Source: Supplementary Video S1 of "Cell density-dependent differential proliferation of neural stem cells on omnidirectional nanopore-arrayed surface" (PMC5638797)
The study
The authors mould polystyrene culture dishes whose surface is either flat or patterned with an array of nanopores (about 200 nm wide, 500 nm deep, 500 nm centre to centre), and test how surface nanotopography affects rat neural stem cells (NSCs) in culture.

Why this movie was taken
It is the flat-surface control, to be compared with a companion movie on the nanopore surface. NSCs from the cortex of E14 Sprague-Dawley rat embryos were expanded for 1 week as neurospheres, dissociated to single cells, and seeded at clonal density (3.3 cells per µl, 1111 cells per square cm) on a flat dish coated with poly-D-lysine and laminin, with the mitogens EGF and FGF2 present. Filming began 24 h after seeding; one image every 10 min for a further 48 h. Single panel, transmitted light in greyscale, no fluorescent marker. The file repeats frames (1148 frames, about 295 distinct). No clock or scale bar is visible in the frames seen.

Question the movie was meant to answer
How do sparsely plated NSCs on a flat surface behave over two days, in number, shape, position and contact with one another?

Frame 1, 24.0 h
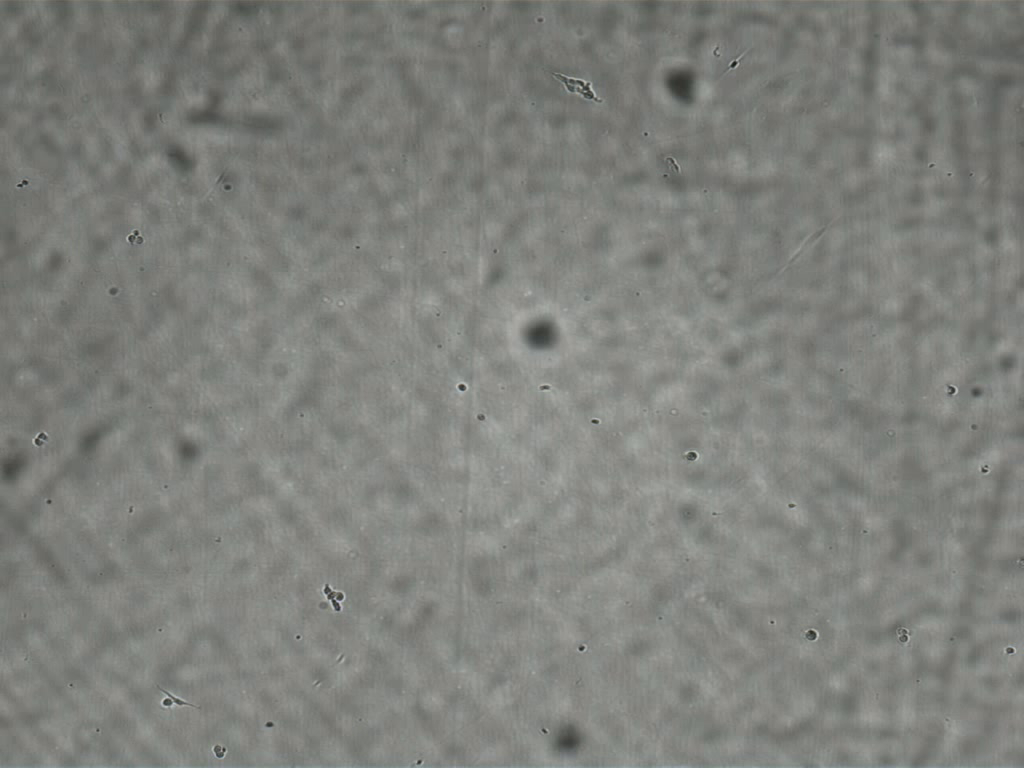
These are neural stem cells from the embryonic rat cortex, sparsely plated so that each could in principle found its own clone. Poly-D-lysine holds their negatively charged surfaces, while laminin engages integrins, giving them traction to spread, extend processes and crawl. EGF and FGF2 drive division and restrain differentiation. On this flat control surface, the film tests how division, death, migration and cell-cell adhesion together shape the population; a cluster can arise from daughters staying together or from separate cells meeting.

One day after seeding, the cells are attached but unevenly spread. Many are small and round, alone or in twos and threes, suggesting weak spreading, though rounding could also mean approaching mitosis or dying, and the smallest dark specks are probably debris. A few have extended thin processes, with a spindle-shaped, bipolar form typical of a migratory progenitor, so the laminin is probably supporting traction. Several cells already touch, most clearly in an elongated, multicellular group near the upper edge and a compact cluster in the lower left. With a cycle of probably most of a day, one founder could hardly produce the larger group by now, so incomplete dissociation or early aggregation probably contributed. A single frame cannot distinguish these origins or reveal movement.

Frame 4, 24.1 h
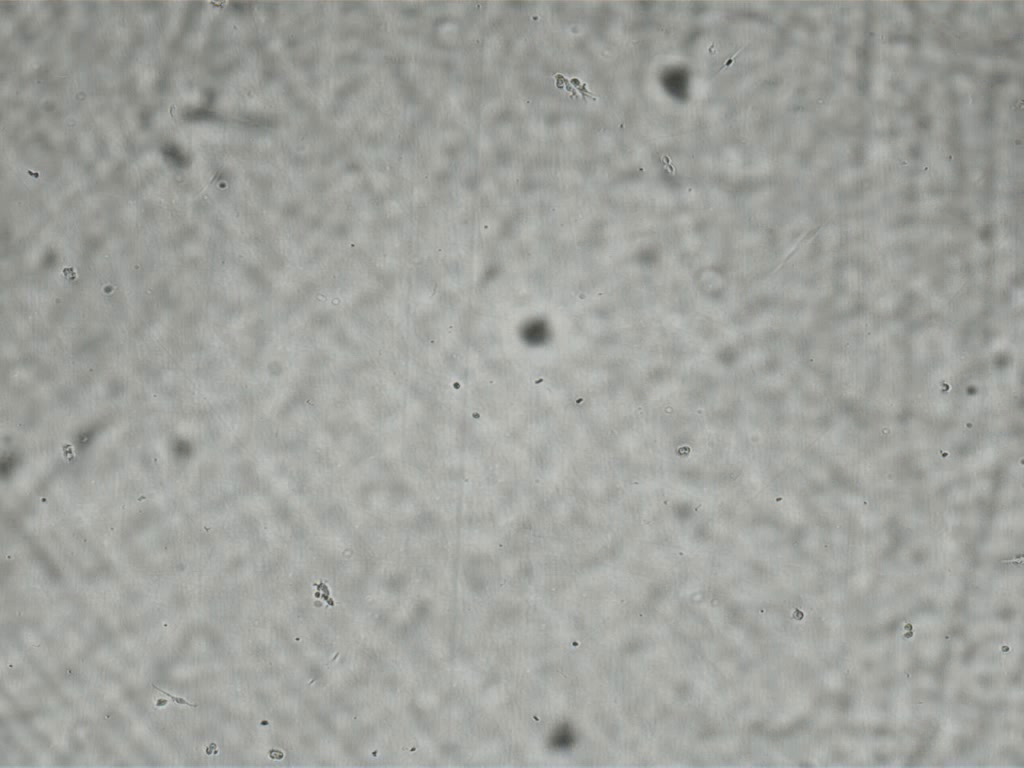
The cells are already repositioning, and unevenly, while their groups reshape. The small cluster at upper left travels about seven cell diameters while keeping together, so its adhesions are holding. A compact group below it also shifts. These frames hold at least three different exposures, so at one every ten minutes the true interval is probably twenty minutes or more. Even so, the longest displacement is very fast for crawling by protrusion and integrin turnover, so this round-celled cluster is probably weakly attached and drifting. The spindle-shaped body near the top edge does not move at all; it could be an anchored cell or an inert or dead one, so it says nothing yet about bipolar cells.

The elongated upper group loses its tapering tip and its cells stand out as rounder bodies, while the lower-left cluster becomes narrower and more compact, consistent with process retraction and cortical tension. One isolated round cell shows two lobes, then an oval outline that still seems to hold two bodies; a doublet turning over or a division would both look like this. Cells newly visible at the field's edges probably moved in from outside rather than being born here.

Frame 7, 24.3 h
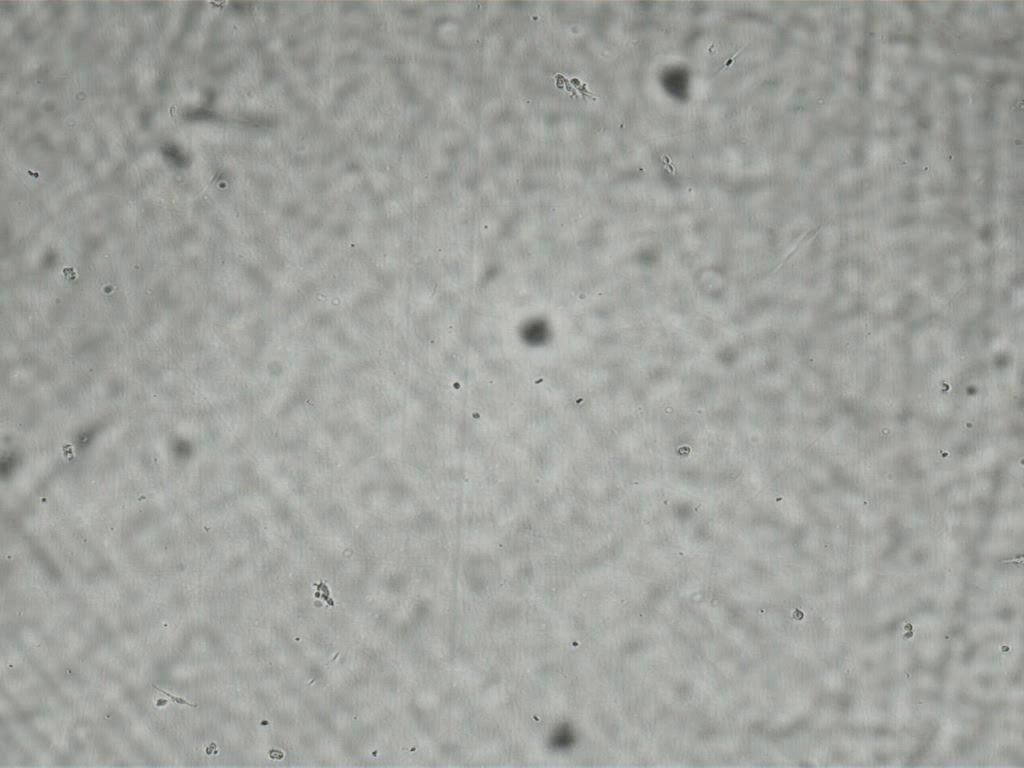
The stem cells show no change because these frames repeat a single exposure. Each ten-minute image is held over about four frames of the file, so every cell, process and contact is necessarily identical across this step. The stillness therefore carries no information about migration, division, death or adhesion, and the fast displacement of the upper-left cluster is neither supported nor weakened by it.

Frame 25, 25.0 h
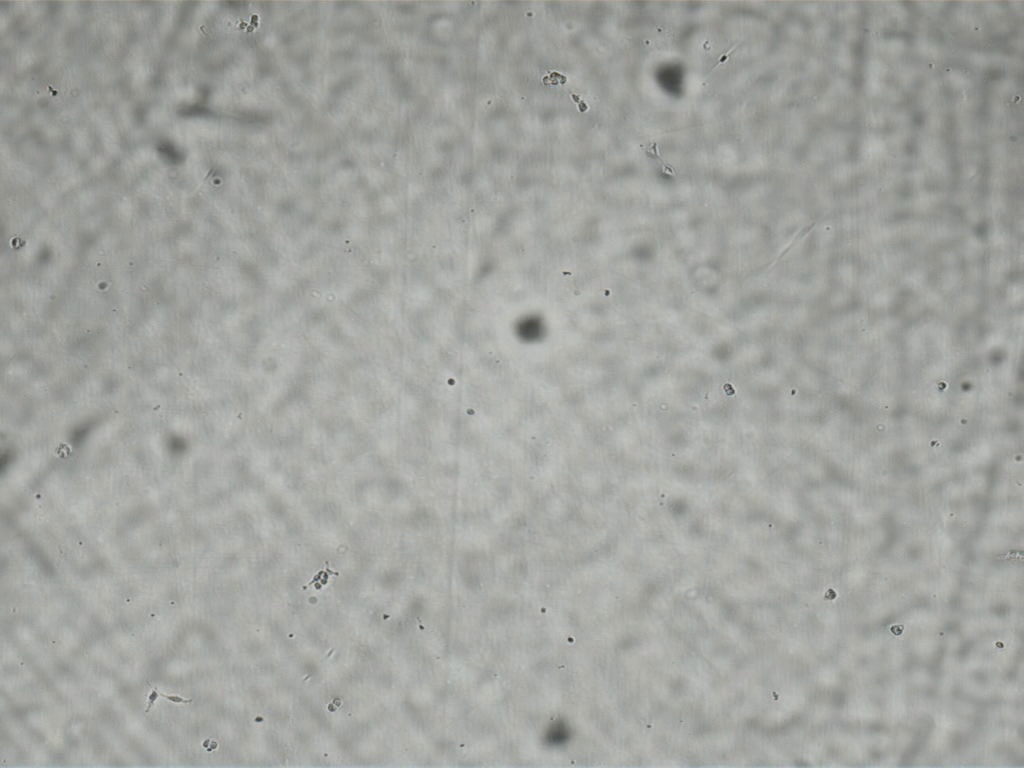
The stem cells' contacts are loosening where they grip the laminin. In the upper multicellular group, one end is drawn out into a thin strand bearing a rounded body; the strand then thickens and breaks, leaving two cells apart from the remaining cluster. Traction at that end probably outpulled the cell-cell adhesions. A nearby touching pair also stretches apart, still joined by a slender process. These separations need no division: both began with cells already in contact.

Elsewhere the round-celled upper-left cluster moves outward as a unit, but in irregular steps of roughly two to three cell diameters in ten minutes, some of them backward. A small two-lobed body travels several diameters up and to the right, and a group enters across the top edge. Their directions differ, so one uniform current does not explain them, but the speed and reversals fit weakly attached bodies jostled by local fluid better than crawling. The spread groups, by contrast, largely hold their ground. The lower-left cluster puts out processes while staying together, and a rounded cell below it becomes spindle-shaped, so the rounding was reversible.

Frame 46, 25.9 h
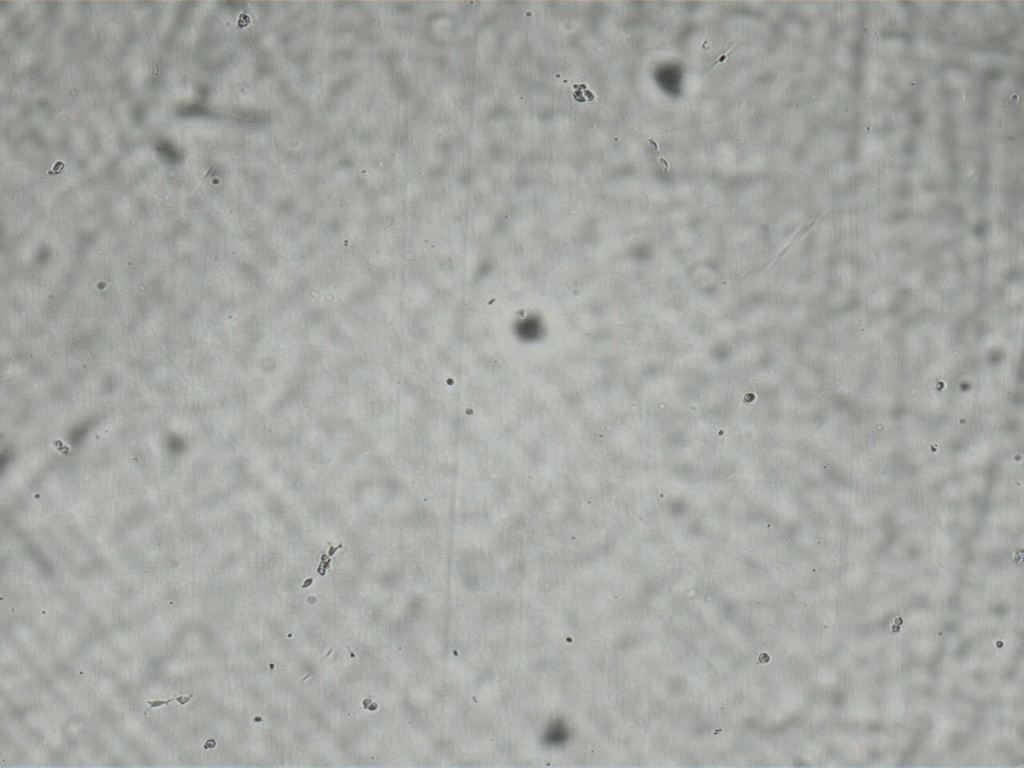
The stem cells are making and breaking contacts repeatedly, so the separations seen earlier were not final. In the upper group, the two detached cells and the remaining cluster close their gap early in the interval, join, and then round up into one compact cluster. Renewed contact probably let cadherin-type adhesions re-form, with cortical tension then drawing the cells together. This enlarges a cluster with no need for division.

The neighbouring pair does the reverse: its cells draw together into one small wedge-shaped body, then part again as two spindle-shaped cells. Meanwhile the lower-left cluster stretches into a chain and its trailing cell pulls away, suggesting that traction on laminin there outweighs adhesion.

Isolated round cells travel in different directions, but with steps too large and erratic to count as evidence of crawling; loose attachment remains likelier. One cell at lower right now looks two-lobed. That could be a division or two touching cells, since another two-lobed body, in mid-field, changes to a compact outline and back as it moves.

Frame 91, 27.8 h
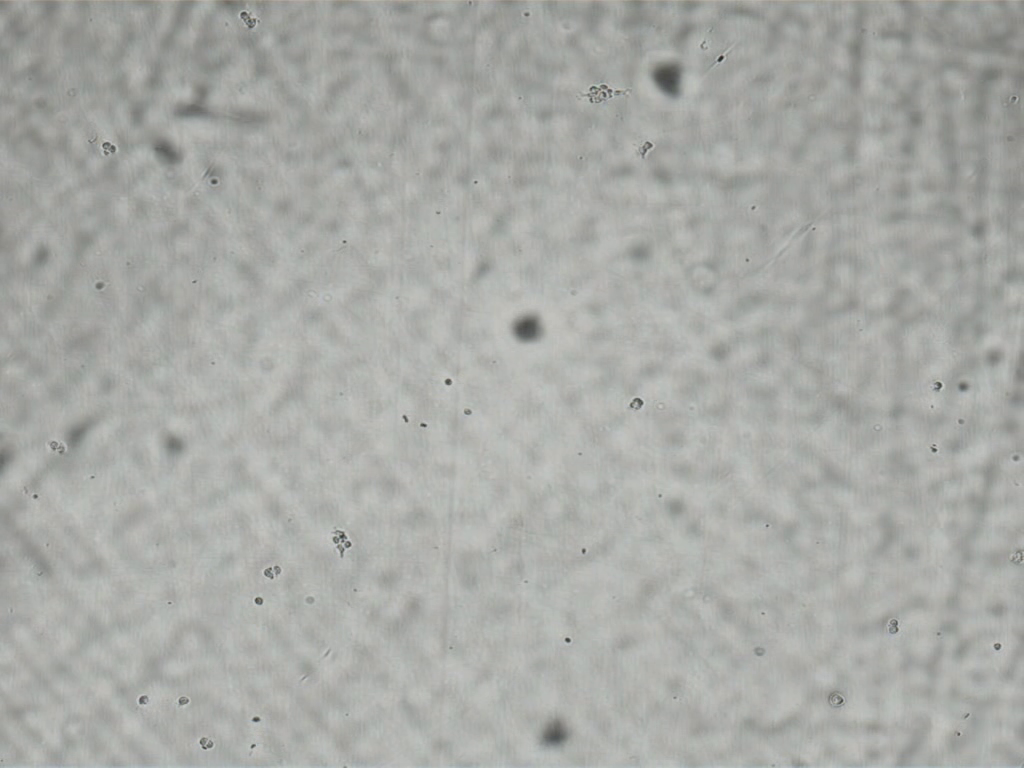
The stem cells are cycling between stretched and rounded states, and their contacts change with them. The lower-left chain draws in its processes early, probably by actomyosin contraction, and becomes a compact cluster. Late in the interval it loosens and extends processes again. The trailing cell, now detached, rounds up and does not visibly rejoin. It then wanders back and forth, covering up to about six cell diameters in ten minutes, while the cluster it left hardly moves. Rounding has evidently cost it its grip on laminin, and fluid probably carries it. The upper cluster repeatedly spreads and compacts, ending drawn out at both sides, while the pair beside it merges again.

Along the lower edge, two spindle-shaped cells stay linked through most of the interval, then retract and become separate round cells. Retraction is reversible here, but entry into mitosis is also possible.

A two-lobed mid-field body also moves several diameters in steps, and shows three lobes from about 26.5–27.0 h with no cell joining, which hints at division, though a hidden cell may have come into view. The two-lobed body at lower right persists, which fits adherent cells or unseparated daughters. The spindle-shaped body near the top still has not changed at all, so it is more likely inert or dead than an anchored progenitor.

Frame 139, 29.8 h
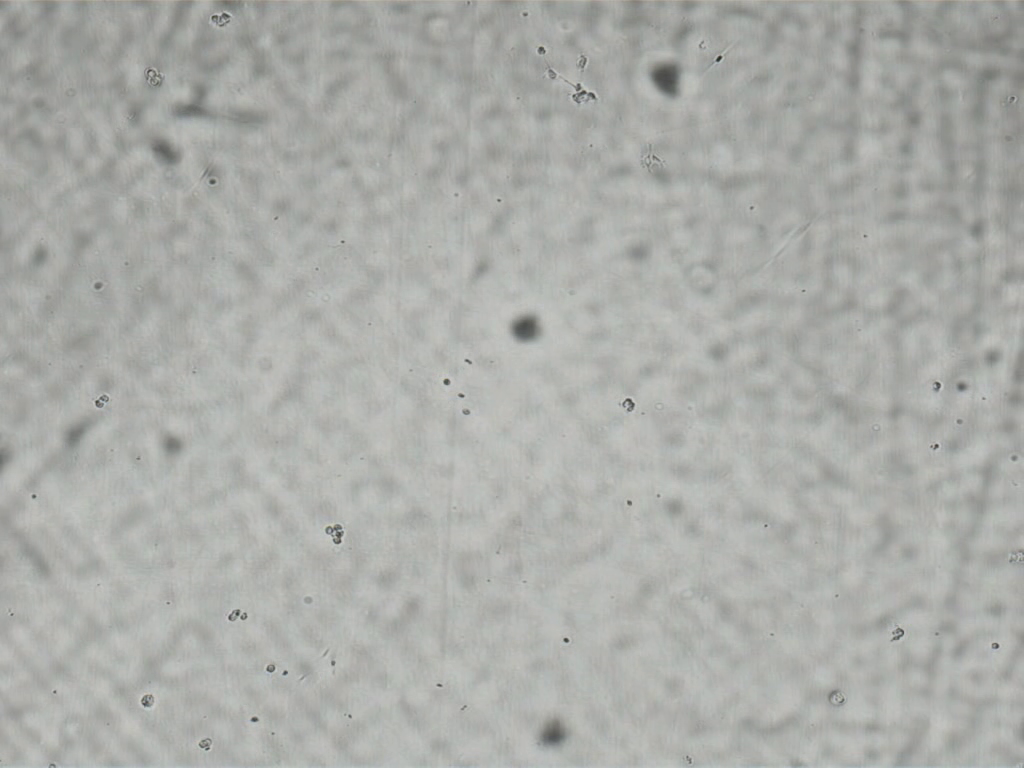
The upper cluster is dispersing without breaking all its contacts. It first elongates, then by 29.4 h extends branching processes, and by 29.8 h several rounded cells have moved outward, at least some still tethered to the remaining core by thin strands. Traction on laminin probably pulls the cell bodies apart faster than their adhesions release. The pair beside it has flattened and spread, suggesting stronger integrin engagement.

Near the lower edge, the two cells that had retracted and separated meet again by 28.2–28.4 h. Three lobes show at 28.9 h with no third cell seen arriving, before the group packs into one compact body, so one of the two may have divided after all. The mid-field body likewise goes from three lobes to four by 28.4 h without a visible joining. Two siblings dividing close together would explain it; in mouse spinal-cord progenitors most siblings divide within a few hours of each other (PMC6078350). No cleavage is resolved in either. The lower-left cluster again stretches and then compacts in place.

Nearby, a three-lobed group is carried about seven cell diameters between 28.7 and 29.0 h and then partly back, while a left-edge pair moves the opposite way later. Such speed and reversal are far too great for crawling, so weakly attached cells are probably jostled by fluid.

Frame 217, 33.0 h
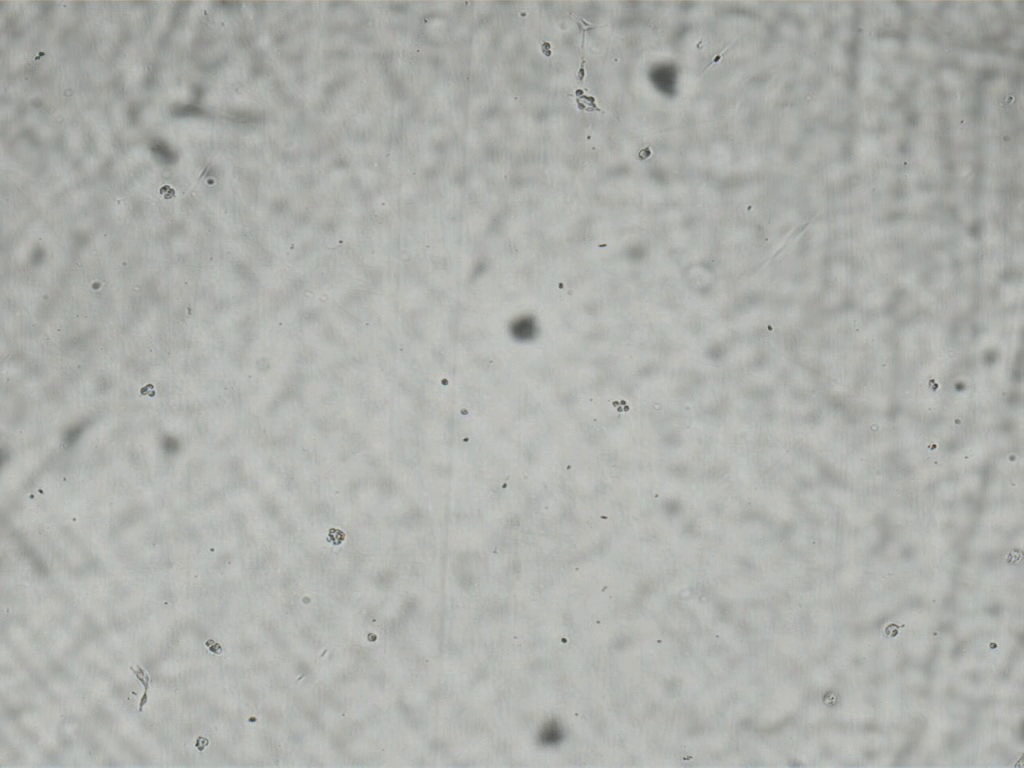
Division has probably joined aggregation as a source of larger clusters, though less dramatically than lobe counts suggest. The lower-left cluster stays almost in place, reads as only about three lobes when packed, then shows six or seven by 31.4 h before closing into a rosette-like ball. Its more open views before this interval already held about five cells, so unstacking accounts for most of the jump and division for perhaps one or two. The mid-field group keeps its four lobes.

Near the lower-left edge, the compact body formed when two cells met stretches into a spindle with a small side lobe by 30.2 h, rounds again by 30.9 h, then opens by 31–32 h into about four bodies, some spread and branching, some round. I see no cell joining it, so at least one of the two founders has probably divided, with EGF/FGF2 driving the cycle and the daughters re-engaging laminin. Since the body held two cells from the start, its rounding need not be mitotic.

The upper cluster keeps pulling apart: by 33.0 h a spread cell sits at the end of a long, thin strand, and a pair sits apart. The flattened pair beside it rounds up by 32.0 h, from retraction or mitotic entry.

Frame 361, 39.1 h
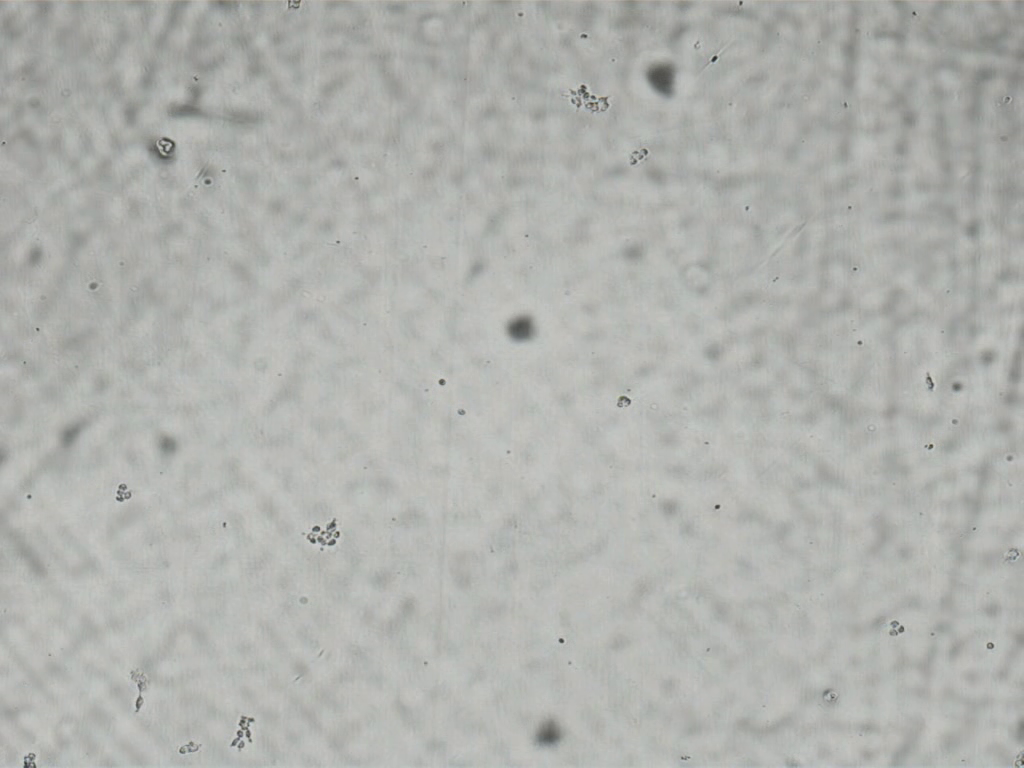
The stem cells are building larger clones by both proliferation and aggregation. The lower-left cluster stays in place and shows about eight lobes by 36–37 h, before any joining. Below it, a wandering single round cell becomes two-lobed at 35.4–35.7 h and stays so, which fits a division. This body then moves up, lies about one cell diameter from the cluster at 37.7 h and is gone ten minutes later, so it almost certainly merged. The loosened rosette of roughly ten lobes at 39.1 h therefore includes cells from outside.

The lower-right pair stretches, then becomes about four lobes with little net movement, which fits EGF/FGF2-driven division with daughters held by adhesion. The mid-field four-lobed group ends compact with fewer visible lobes, so packing hides cells and lobe counts are only approximate.

The upper cluster's dispersal proves reversible: the outlying cells remain nearby through 38.1 h, then by 39.1 h gather into one irregular group. Retracting tethers and renewed adhesion probably pull them back.

The left-hand group moves progressively downward after 35 h without breaking up, consistent with collective crawling or slow drift, whereas the upper-left cluster wanders back and forth. Near the lower-left edge, the group stays anchored, but its lower cell rounds up, parts from the rest at 38.2–38.9 h and relinks by 39.1 h.

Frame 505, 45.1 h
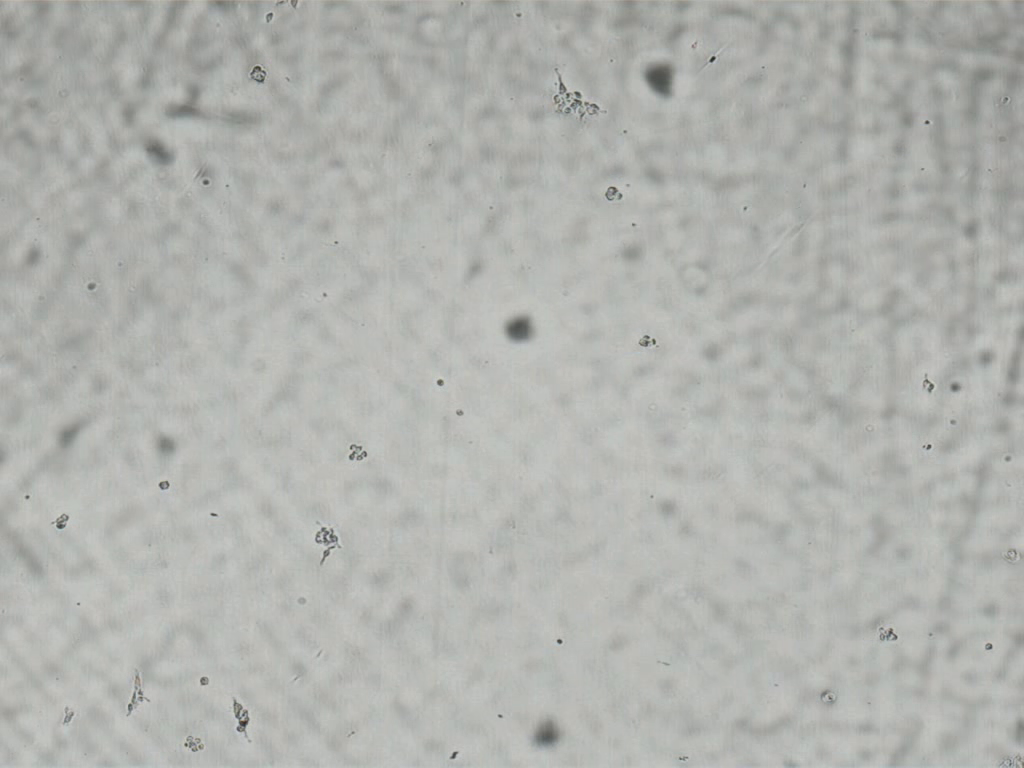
The stem cells are now seeding new clusters from existing ones, so clone growth and dispersal run together. In the lower-left cluster, a spindle-shaped body stretches out of the top from 39.6 h and breaks away by 40.4–40.6 h. By 40.8 h it rounds into three lobes, so the spindle carried several cells, not one; no division could be that quick. It climbs several cell diameters and stays detached, reaching about four or five lobes by 45.1 h. No cell is seen joining it, so division is likely, though unstacking could also add lobes. The parent repacks into a rosette, then sends a spindle-shaped cell out below.

The left-hand group likewise sheds a spindle-shaped cell at 42.1 h, which rounds up and stays apart while the rest moves down and left. Near the lower-left edge, the long-linked bodies pull into separate pieces at 41.1–41.4 h, then most gather into a compact rosette by 42.8 h and spread again. Traction probably beats adhesion at the cluster rim, so my view of daughters being held together needs qualifying.

The pair beside the upper cluster nears it by 41–42 h, then withdraws, while the cluster extends branching processes. Shape still cycles, so spreading alone need not mean differentiation.

